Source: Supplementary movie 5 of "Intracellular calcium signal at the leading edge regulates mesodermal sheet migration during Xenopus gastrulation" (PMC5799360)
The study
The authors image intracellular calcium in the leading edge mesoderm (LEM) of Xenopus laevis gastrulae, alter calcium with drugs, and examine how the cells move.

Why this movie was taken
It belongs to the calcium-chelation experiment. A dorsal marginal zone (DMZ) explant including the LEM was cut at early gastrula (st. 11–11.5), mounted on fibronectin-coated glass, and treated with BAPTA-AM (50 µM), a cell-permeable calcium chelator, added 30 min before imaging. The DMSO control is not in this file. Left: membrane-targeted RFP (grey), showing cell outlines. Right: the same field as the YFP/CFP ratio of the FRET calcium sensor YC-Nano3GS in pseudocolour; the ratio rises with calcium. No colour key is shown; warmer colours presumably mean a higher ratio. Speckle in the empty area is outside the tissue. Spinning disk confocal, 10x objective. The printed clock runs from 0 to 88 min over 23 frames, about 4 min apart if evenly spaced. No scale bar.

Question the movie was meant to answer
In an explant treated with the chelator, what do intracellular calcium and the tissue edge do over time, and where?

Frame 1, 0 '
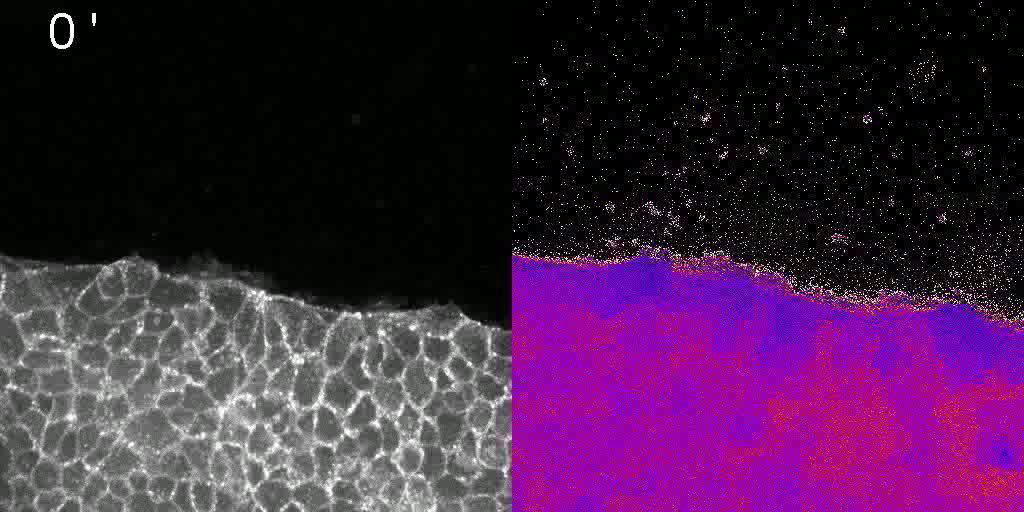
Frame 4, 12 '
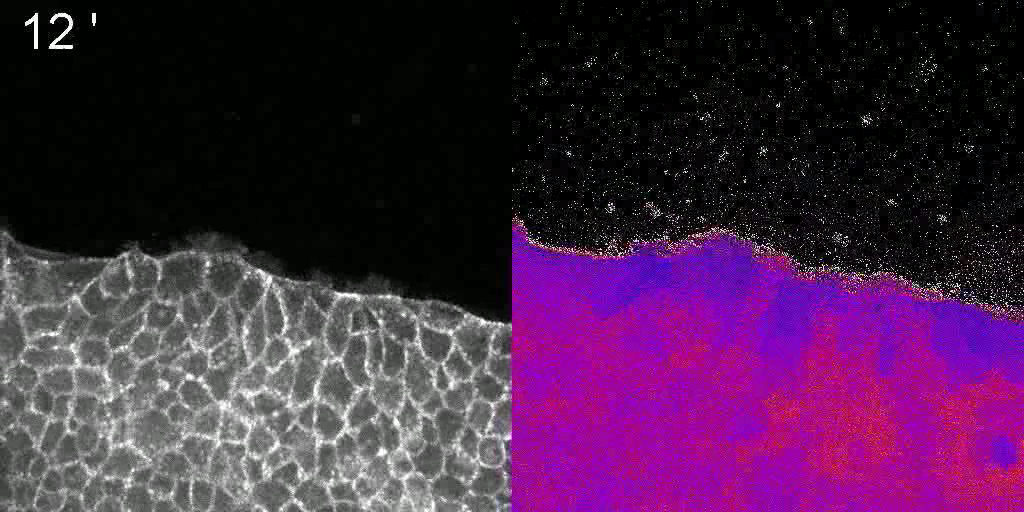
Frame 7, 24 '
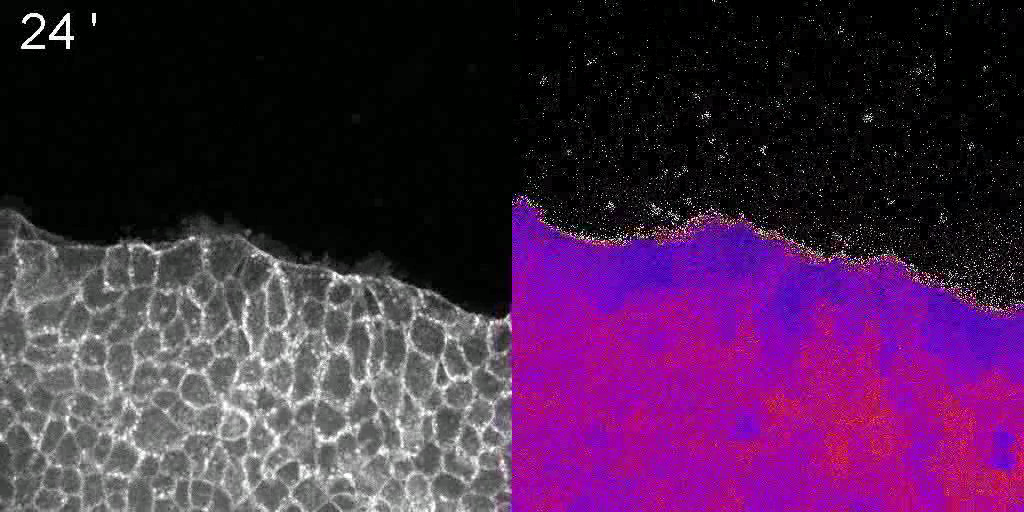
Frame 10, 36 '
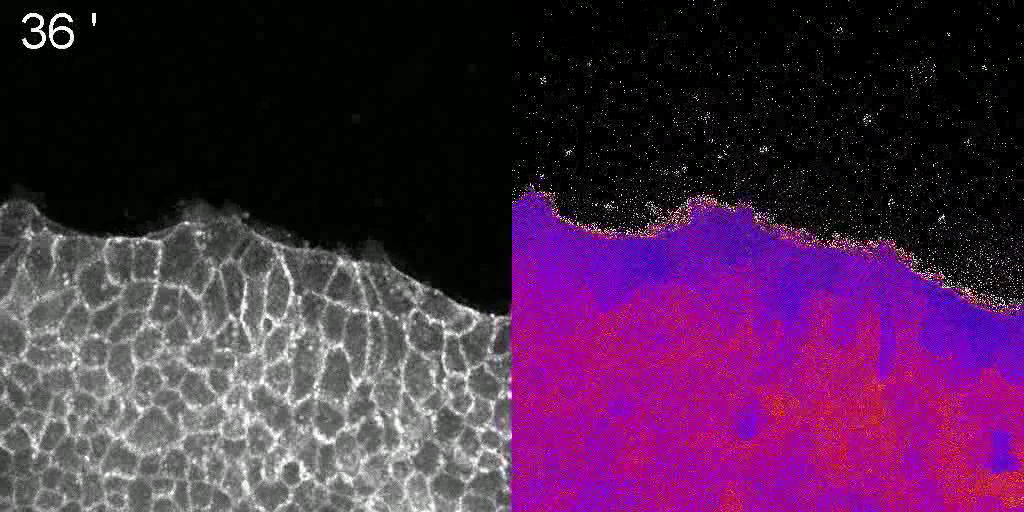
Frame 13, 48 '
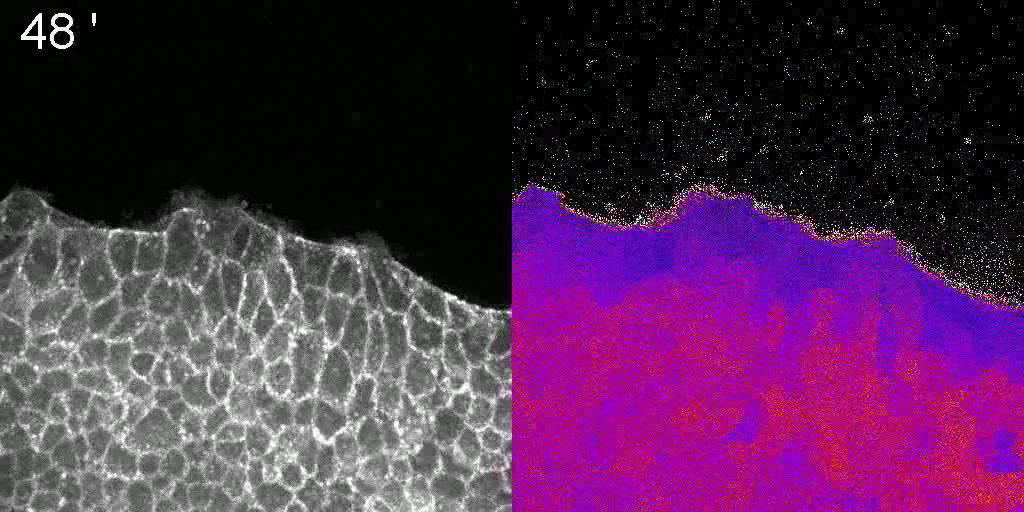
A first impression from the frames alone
The low-ratio front band widens with the front cells and does not spread back through the sheet. Seen: the low-ratio zone covers about one and a half cell diameters at the start and nearly three by about 72 min. Its rear border moves forward more slowly than the free edge. Inference: the band follows particular front cells as they stretch, or as cells insert. That would make it a property of leading mesoderm identity, sheet thickness or chelator loading, not a travelling signal. It is notable because front cells are the flaring ones in the untreated explant, so the most active cells may sit lowest once buffered.

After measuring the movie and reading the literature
Low-calcium-reading front band widens as tissue stretches
In one chelator-treated frog mesoderm sheet, a strip of low calcium-sensor reading along the moving edge gets wider mostly because the front tissue stretches, and why the front reads low at all is not settled.

What cannot be settled comes first. No calcium-insensitive sensor, raw YFP/CFP, z-stack or matched DMSO movie is available, so the cause of the low front reading is untested, and everything about widening rests on one explant.

Within that explant the observation is real. The leading rows read lower than the rear in 15 of 15 strips at all eight sampled frames. As the edge advances 71 pixels, the low strip deepens by 20-30, from about two to three cell diameters, so its rear border trails the edge.

Is this recruitment of more tissue, or the same tissue spreading? Following points in the membrane channel, 993 of 1171 initially low points stay low, while 178 leave and 205 join. The low share of tracked tissue is 0.28 at both ends. That tissue expands 1.61-fold, against 1.86-fold for the low area, with the greatest stretch beside the border. Stretch therefore accounts for most of the widening, and a backward-spreading signal is not needed. I put this at 70%.

Several measurements pull the other way. About 29% of the area growth is unexplained; inserted cells or untracked tissue at the extreme edge could supply it, and one focal plane cannot say. Readings are not frozen in the tissue: the outermost points fall and those just behind the border rise. Behind the band, tracked tissue predicts its final reading hardly better than fixed position does (0.55 against 0.50), so the result concerns the band and not individual cells.

The low front is not clearly a product of buffering. It appears without chelator in the cap-less embryo at 11 of 11 sampled frames, visible but unremarked in Fig. 2a, and in the untreated explant at 5 of 8, vanishing during flares. In Cytochalasin D it is weak and late, and Fig. 5a before ionomycin shows none plainly. It is strongest here, so uneven chelator loading may contribute. The file supplied as movie 4 is identical to this one in all 23 frames.

My leading inference for the low reading is geometry: the authors draw a wedge tapering at the edge and subtract a single empty-area background. Weak or negative ratio-brightness relations at equal depth speak against the simplest version. Truly lower resting calcium remains possible, at about 22%.

The paper scores transients against a moving median, which hides resting differences, and the text I read does not mention the band. Leaders pulling followers is known for this tissue. What is new is modest: a resting band, measured once, that widens largely by stretch.

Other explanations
1) Truly lower resting calcium in leading mesoderm, about 22%. For: low edge without chelator in movies 2 and 3 between flares; low islands behind the band persist (window minima, cells not tracked). Against: absent mid-movie in movie 3, flat at the start in movie 6, no control sensor.
2) Stronger chelator loading at the thin front, about 20% as a contributor. For: difference here (-41 to -79) exceeds movie 3 (+5 to -36) and grows. Against: low edge also occurs without BAPTA in 2 movies; one explant each, and display scaling may differ.
3) Low readings spreading back through cells, about 10%. For: 205 points join, close to the border (median start 37 px), and contrast deepens. Against: net gain only 27 of 1171 points.
4) Low cells inserted from deeper layers, or untracked tissue at the extreme edge expanding, about 25% as a contributor: either could fill the unexplained 29%. The shallowest tracked points end 30 px deep instead of 19, so some untracked material lies ahead of them. Not testable in one plane.
5) Drift or bleaching: rear readings rise here and in movies 2 and 3, which raises contrast. It does not explain widening at a fixed threshold, about 5% for the band; a likely contributor to contrast.

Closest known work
Nearest opened: PMC5799360 (source). Same sensor and explants, transients, slower leaders under BAPTA, and an unremarked dark edge in Fig. 2a. Left as new: measurement of the resting low band and that it widens largely with tissue stretch, in one explant.
PMC11360141 (opened, passages): leaders pull followers in Xenopus mesendoderm explants; radial intercalation spreads the sheet. Explains the mechanics; no calcium imaging in passages read.
PMC2814847 (opened, passages): calcium elevations in chordamesoderm, possibly linked to stretch; opposite sign and another tissue.
PMC9941493 (search abstract only; reading refused for lack of calls): FRET errors where autofluorescence-to-signal ratio varies.
PMC8553573 (search abstract only): head versus trunk mesoderm behaviours, no calcium in the abstract.
Searches in checks gave no report of this band; that is a limited search.

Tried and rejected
Fire-table inversion left large residuals and a jump near index 45-63. R-B is not monotone in the darkest colours, so red was used for movie 6. The "p25" figure in a check compares the front's lower quartile with the rear's median and is biased toward a low front, so it was not used; the like-for-like quartiles show the low front in movie 3 at 4 of 5 frames and not at frame 12. Watershed cell counts rejected. Movie 4 as a control rejected: identical file. My first version overstated repeats as 3 of 3 and gave the unexplained growth as 15%; corrected to 2 of 3 and about 29%.

